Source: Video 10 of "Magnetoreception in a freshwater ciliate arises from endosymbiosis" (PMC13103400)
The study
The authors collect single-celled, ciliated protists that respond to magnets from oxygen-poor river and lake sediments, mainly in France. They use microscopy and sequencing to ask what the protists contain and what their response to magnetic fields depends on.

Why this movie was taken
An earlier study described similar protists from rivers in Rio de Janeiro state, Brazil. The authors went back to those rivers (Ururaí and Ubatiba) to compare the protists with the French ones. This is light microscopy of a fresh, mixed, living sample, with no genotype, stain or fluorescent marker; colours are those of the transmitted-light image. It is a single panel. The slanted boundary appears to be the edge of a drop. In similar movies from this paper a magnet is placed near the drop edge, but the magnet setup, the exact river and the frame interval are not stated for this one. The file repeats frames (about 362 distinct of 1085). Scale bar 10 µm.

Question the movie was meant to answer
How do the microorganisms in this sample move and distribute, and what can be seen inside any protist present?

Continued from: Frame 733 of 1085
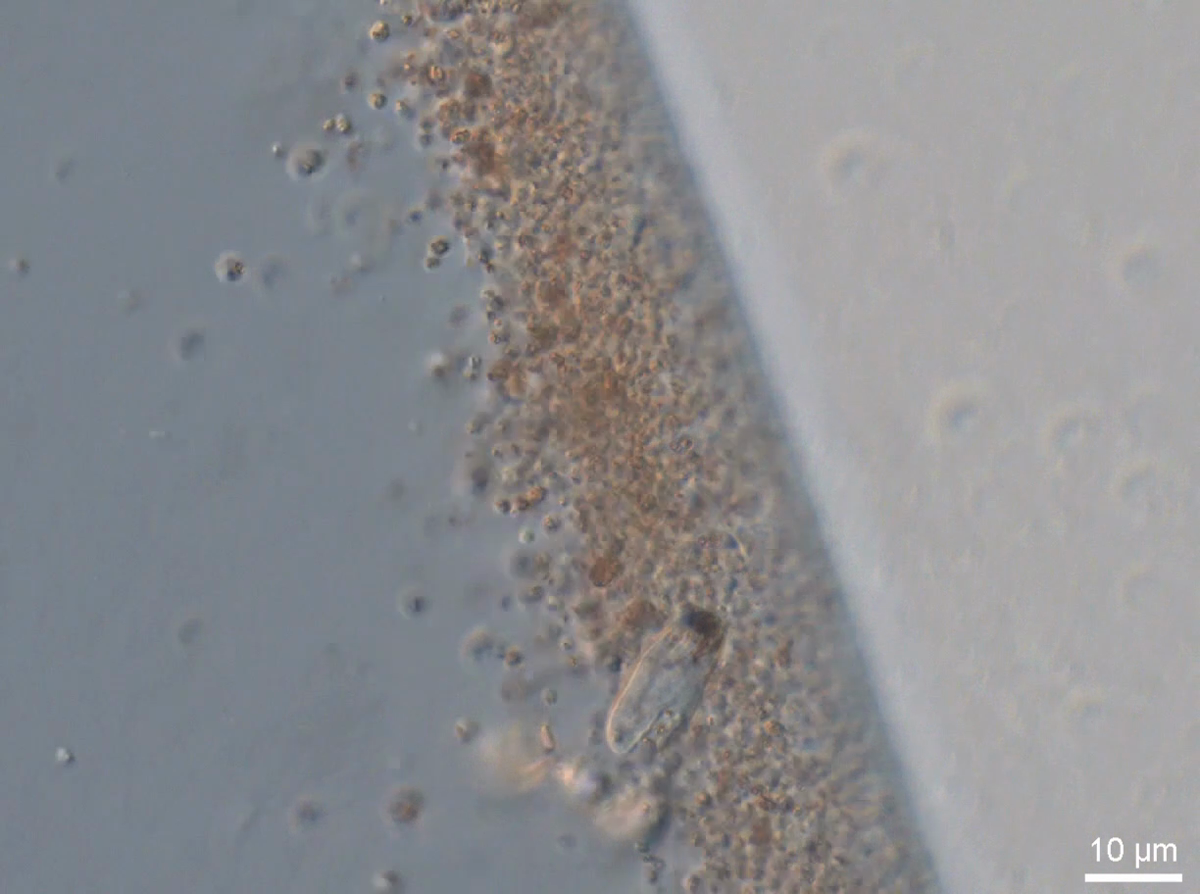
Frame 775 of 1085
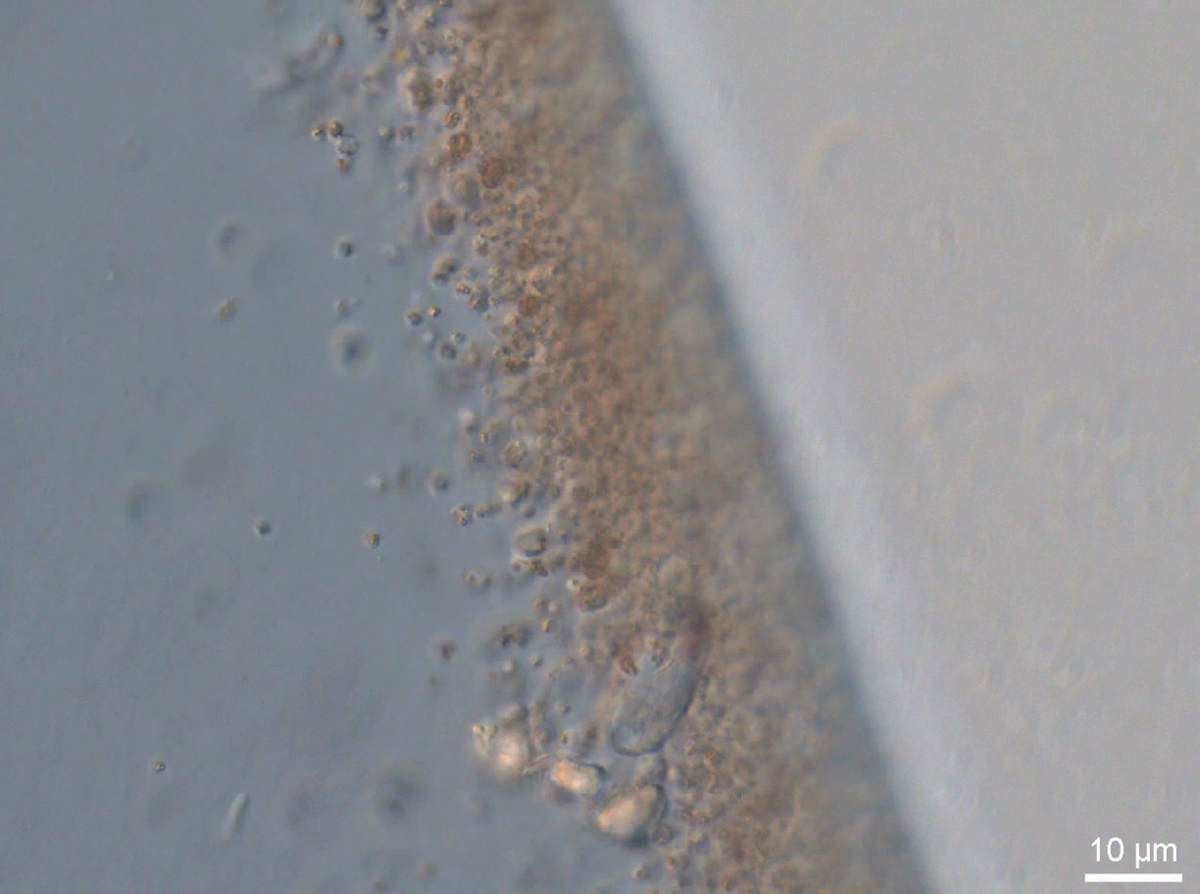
The protist remains parked among the bacteria, and it now appears to lie tilted in depth. As focus moves away from the outermost bacteria, its dark pole fades into blur, while its rounded pale end and the neighbouring grains are seen more clearly. The dark pole therefore probably sits nearer the level of the margin bacteria, which means my earlier placing of the whole cell at the grains' depth was too simple. The mass has not visibly moved or left the cell, whose axis turns by only about 5°. Round granular bacteria now overlap the body near that pole, but they do not explain the compartment I noted earlier, whose boundary kept its place beside the mass while the cell turned; that still fits something inside the cell.

Larger brownish round cells, about 3 µm, resolve along the band's inner fringe, consistent with bigger cells lying where the drop is deeper. Granule-filled individuals beside them change position between views, probably by swimming. A small cluster nearby stays put and is probably stuck or settled. The band's blurred outer side reflects focus, not dispersal.

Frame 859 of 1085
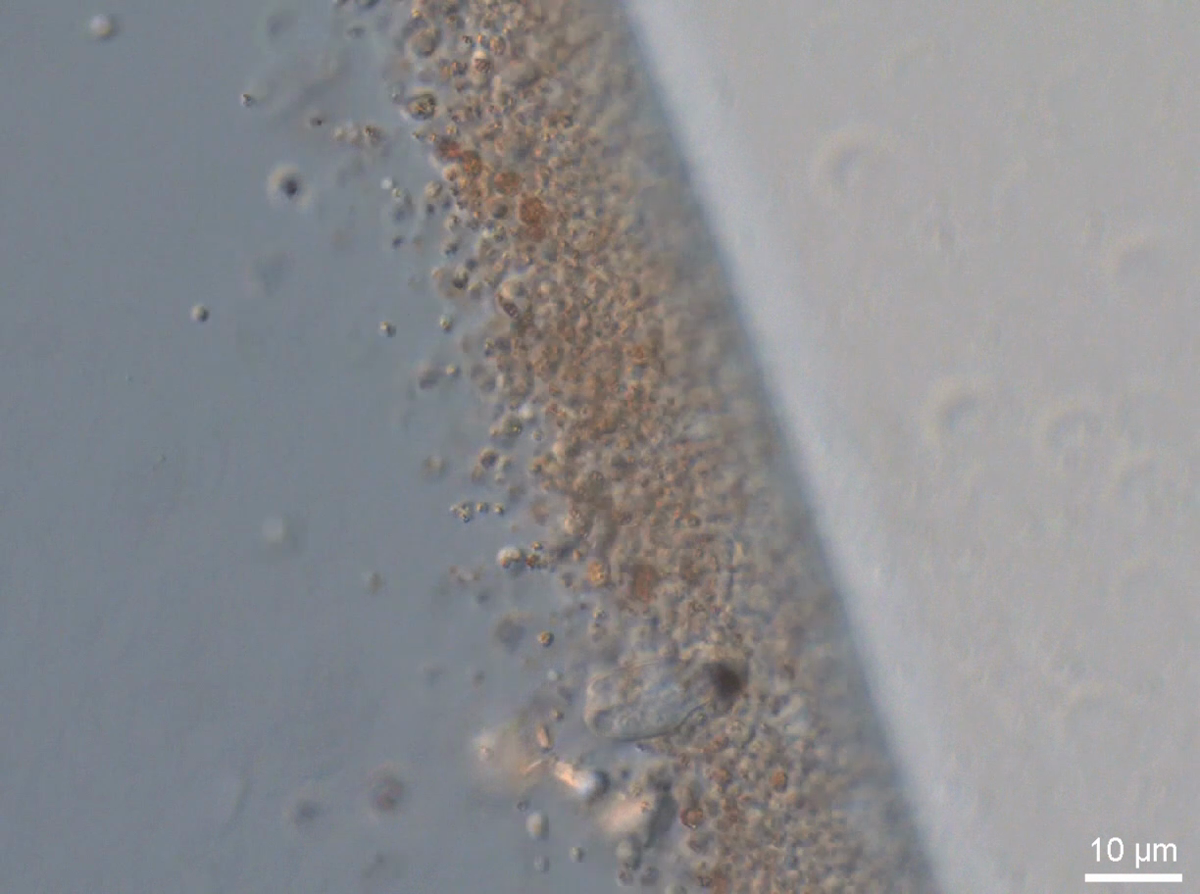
The protist makes its largest turn so far, which shows it is not firmly wedged. For most of the interval its axis hardly changes where it can be seen. Then, late on, it swings by roughly 50° while the grains beside it stay put. Its dark pole shifts about 6 µm along and toward the drop margin as the pale end swings toward open water, so it turns about its mid-body and is not pinned at the dark pole, as I earlier suggested.

It ends with the dark pole facing the margin almost squarely. A magnetic mass realigning with a field would do this, reviving an idea I had played down, but a burst of ciliary beating, flow or pushing by bacteria could too. The mass turns with the body, confirming that the cell carries it. The pale body and the grains are now in better focus than the outermost bacteria, which stay blurred, and the dark mass still looks soft, so the cell probably remains tilted in depth.

The bacterial band keeps its width, and a short row of granular cells at its inner fringe stays settled.

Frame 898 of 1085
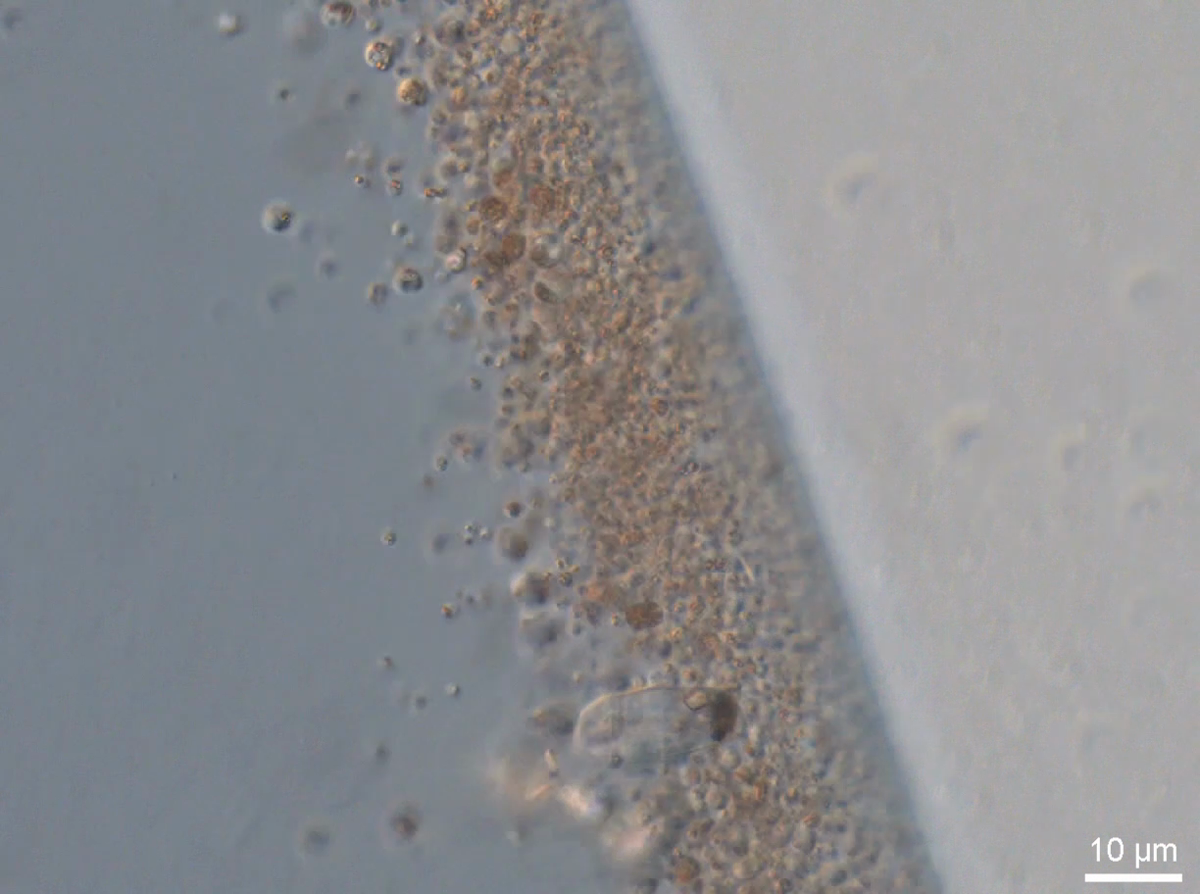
The protist now rocks around its new heading instead of settling on it. Its dark pole keeps facing the drop margin. The long axis first holds, then tips by roughly 15°, passing through square to the margin, and late in the interval swings back close to its starting angle, staying within about 10–15° of perpendicular. During the tip, the two ends shift about 2–3 µm in opposite directions along the margin while the neighbouring grains stay put, so it again turns about its mid-body; a further late shift is shared by the whole view. Wobbling about one direction is what a weak magnetic torque disturbed by bacteria or the cell's own activity could produce, but loose crowding by neighbours would also limit the turning.

In the sharpest view, the mass fills the pole like a cap, with a faceted, refractile body about 2.5 µm across beside it, inside the cell's outline. Its angular edges suggest a crystal, a swallowed mineral grain or a piece of diatom more than a bacterium. Pale vesicle-like spots dot the remaining cytoplasm, and cilia remain unresolved.

The bacterial band keeps its width, and a large brown cell near the protist is jostled without leaving.

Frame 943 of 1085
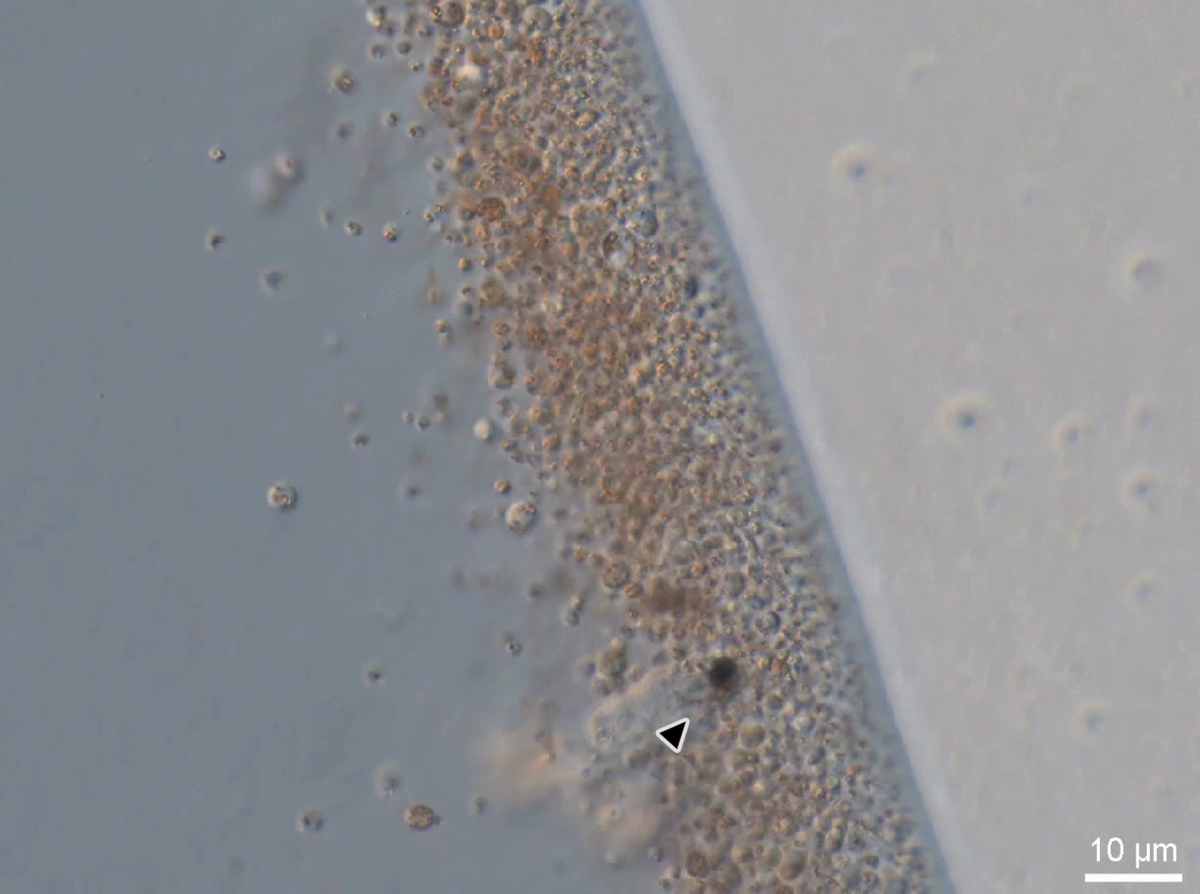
The protist continues its wobble, but it now swings through the direction square to the drop margin and slightly past it. Its axis turns by roughly 15–25°, mostly early, then changes little as the body blurs. Relative to the margin, the dark pole moves about 2–3 µm along it; the rest of its apparent shift is shared by the whole view. Repeated passes on both sides of one heading fit a weak magnetic torque disturbed by neighbours or ciliary activity, though loose confinement would look similar.

The dark mass changes from a broad cap to a compact, nearly black disc about 3 µm across as focus moves up toward the level of the outermost bacteria, while the pale body fades. It probably extends through depth, so each focus shows a different slice; rolling could add to this. The order in which mass and body blur again fits a cell tilted with its dark pole nearer the margin bacteria's level. The refractile neighbouring body's loss from view is not evidence of digestion.

The bacterial band keeps its width, and a granule-filled cell at its inner fringe holds its place, probably settled, while open-water cells turn over.

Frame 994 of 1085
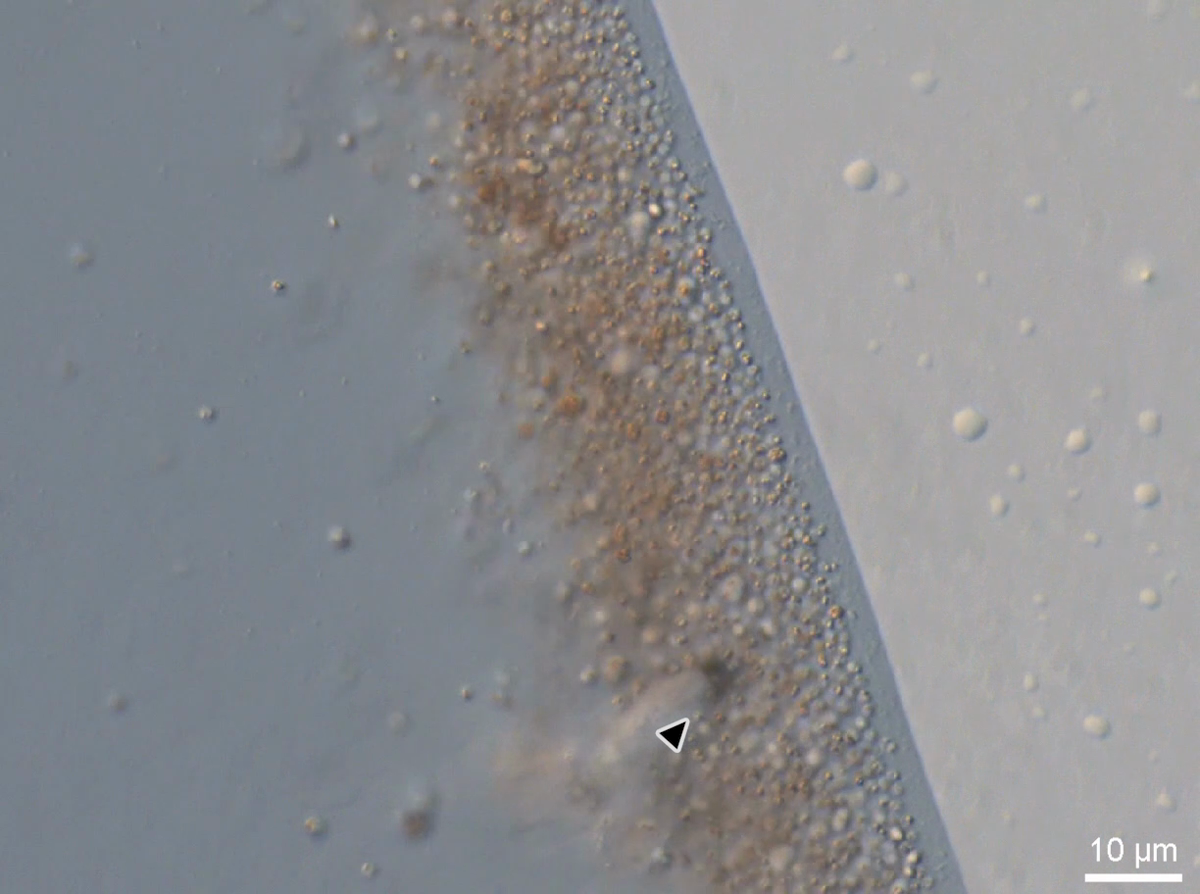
The protist pauses its wobble: its long axis stays within a few degrees and its dark pole within about a micrometre, still facing the drop margin roughly squarely. Holding a heading after rocking across it fits weak magnetic alignment, but a resting cell hemmed in by bacteria would look the same. As focus moves through it, the black disc gives way to a small cap on a smooth, pale body and then a smudge, so its contents have not visibly changed.

The outermost bacteria come to their sharpest as that mass blurs, so they lie at a somewhat different depth. They form a sparse layer just short of the margin, while larger brownish cells blur deeper in, which supports the wedge of thinning water. One of these brown cells shifts by up to 2–3 µm and returns, suggesting jostling within the crowd. A granular open-water cell disappears early, with little change in focus, and probably swam off; two others remain settled.

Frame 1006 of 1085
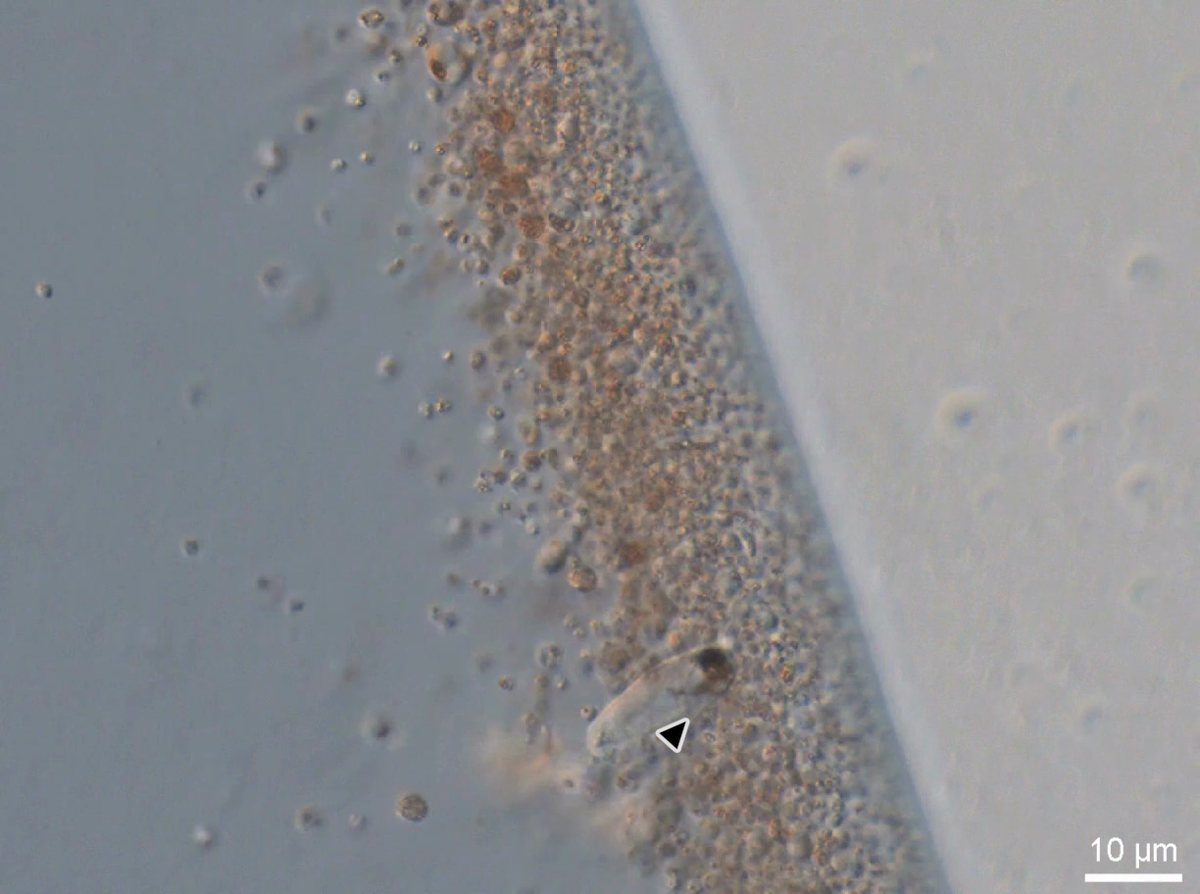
The protist keeps its position and heading, so the pause in its wobble continues: the dark pole shifts by less than about 1 µm and the pale end stays put, with the long axis still within 10–15° of perpendicular to the drop margin. Weak magnetic alignment or loose crowding could both hold it there. With its plane now in focus, the cell is a gently bowed, pale body about 17 µm long. Its nearly black mass, about 3 µm across, is partly rimmed by brownish material, so the two may share one compartment, perhaps a food vacuole, though overlapping bacteria could supply the brown.

The protist sharpens as the outermost bacteria blur, again placing them at different depths. A few crescent-shaped outlines, about 3 µm long, appear among the round cells, probably curved bacteria or the edges of larger cells. The inner fringe looks more populated because of focus, not recruitment; a 3 µm granule-packed body beyond it remains settled.

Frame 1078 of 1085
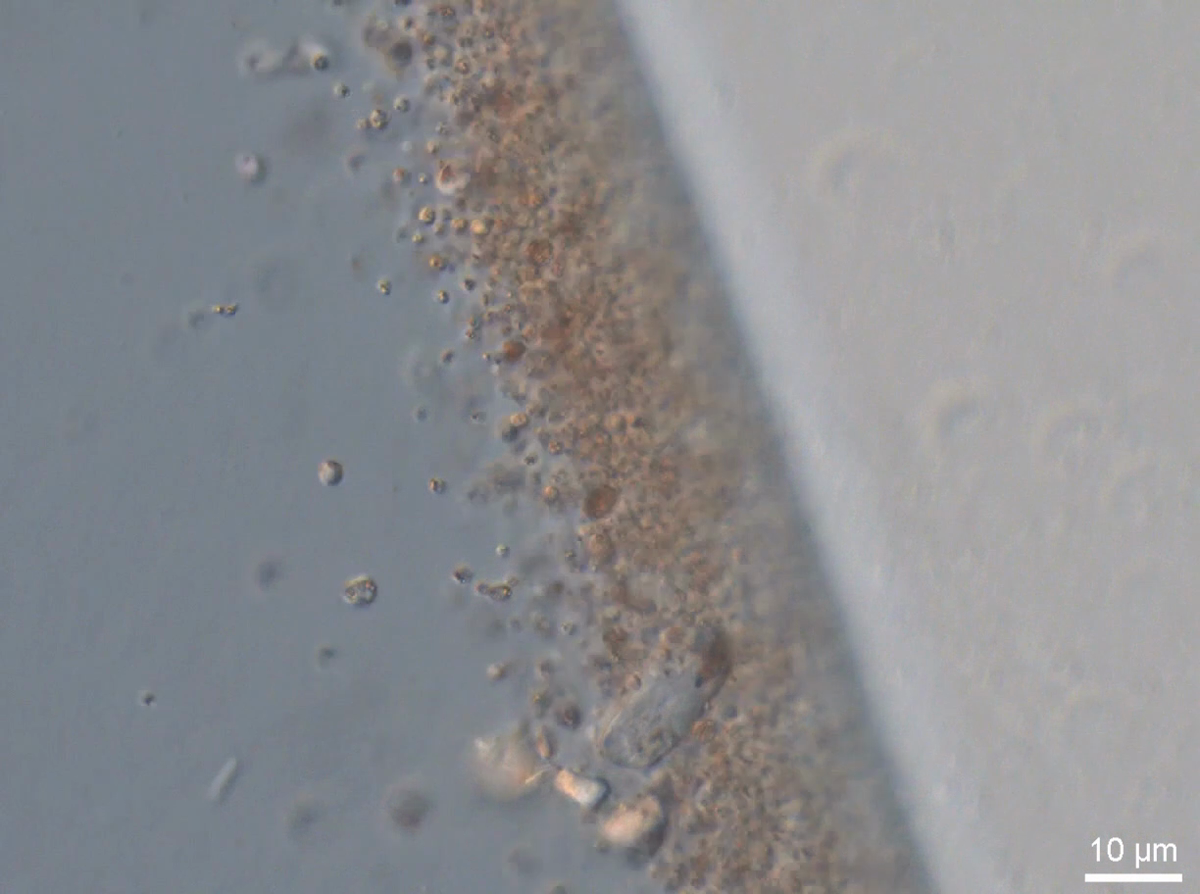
The protist resumes turning slowly without leaving the bacterial band. Its axis swings gradually by about 10–15°, leaving it about 25–30° from perpendicular to the drop margin, while its dark pole and the neighbouring grains barely move. That departure makes the earlier pause look less like firm magnetic alignment. A weak torque, ciliary activity or pushing by bacteria could still explain it, since the field direction is unknown.

As focus reaches the grains, the broad pale end sharpens and the dark mass fades to a smudge, supporting a cell tilted in depth with its dark pole nearer the level of the margin bacteria. The cytoplasm holds small granules or vesicles, and cilia remain unresolved.

What looks like one granule-filled cell, about 4 µm across, moves steadily some 10 µm away from the band, while a cell cluster and a settled body nearby stay put. This suggests slow swimming or drift, so not every cell is heading toward the margin. A stationary 5 µm rod, perhaps a bacterium, resolves at the grains' depth.

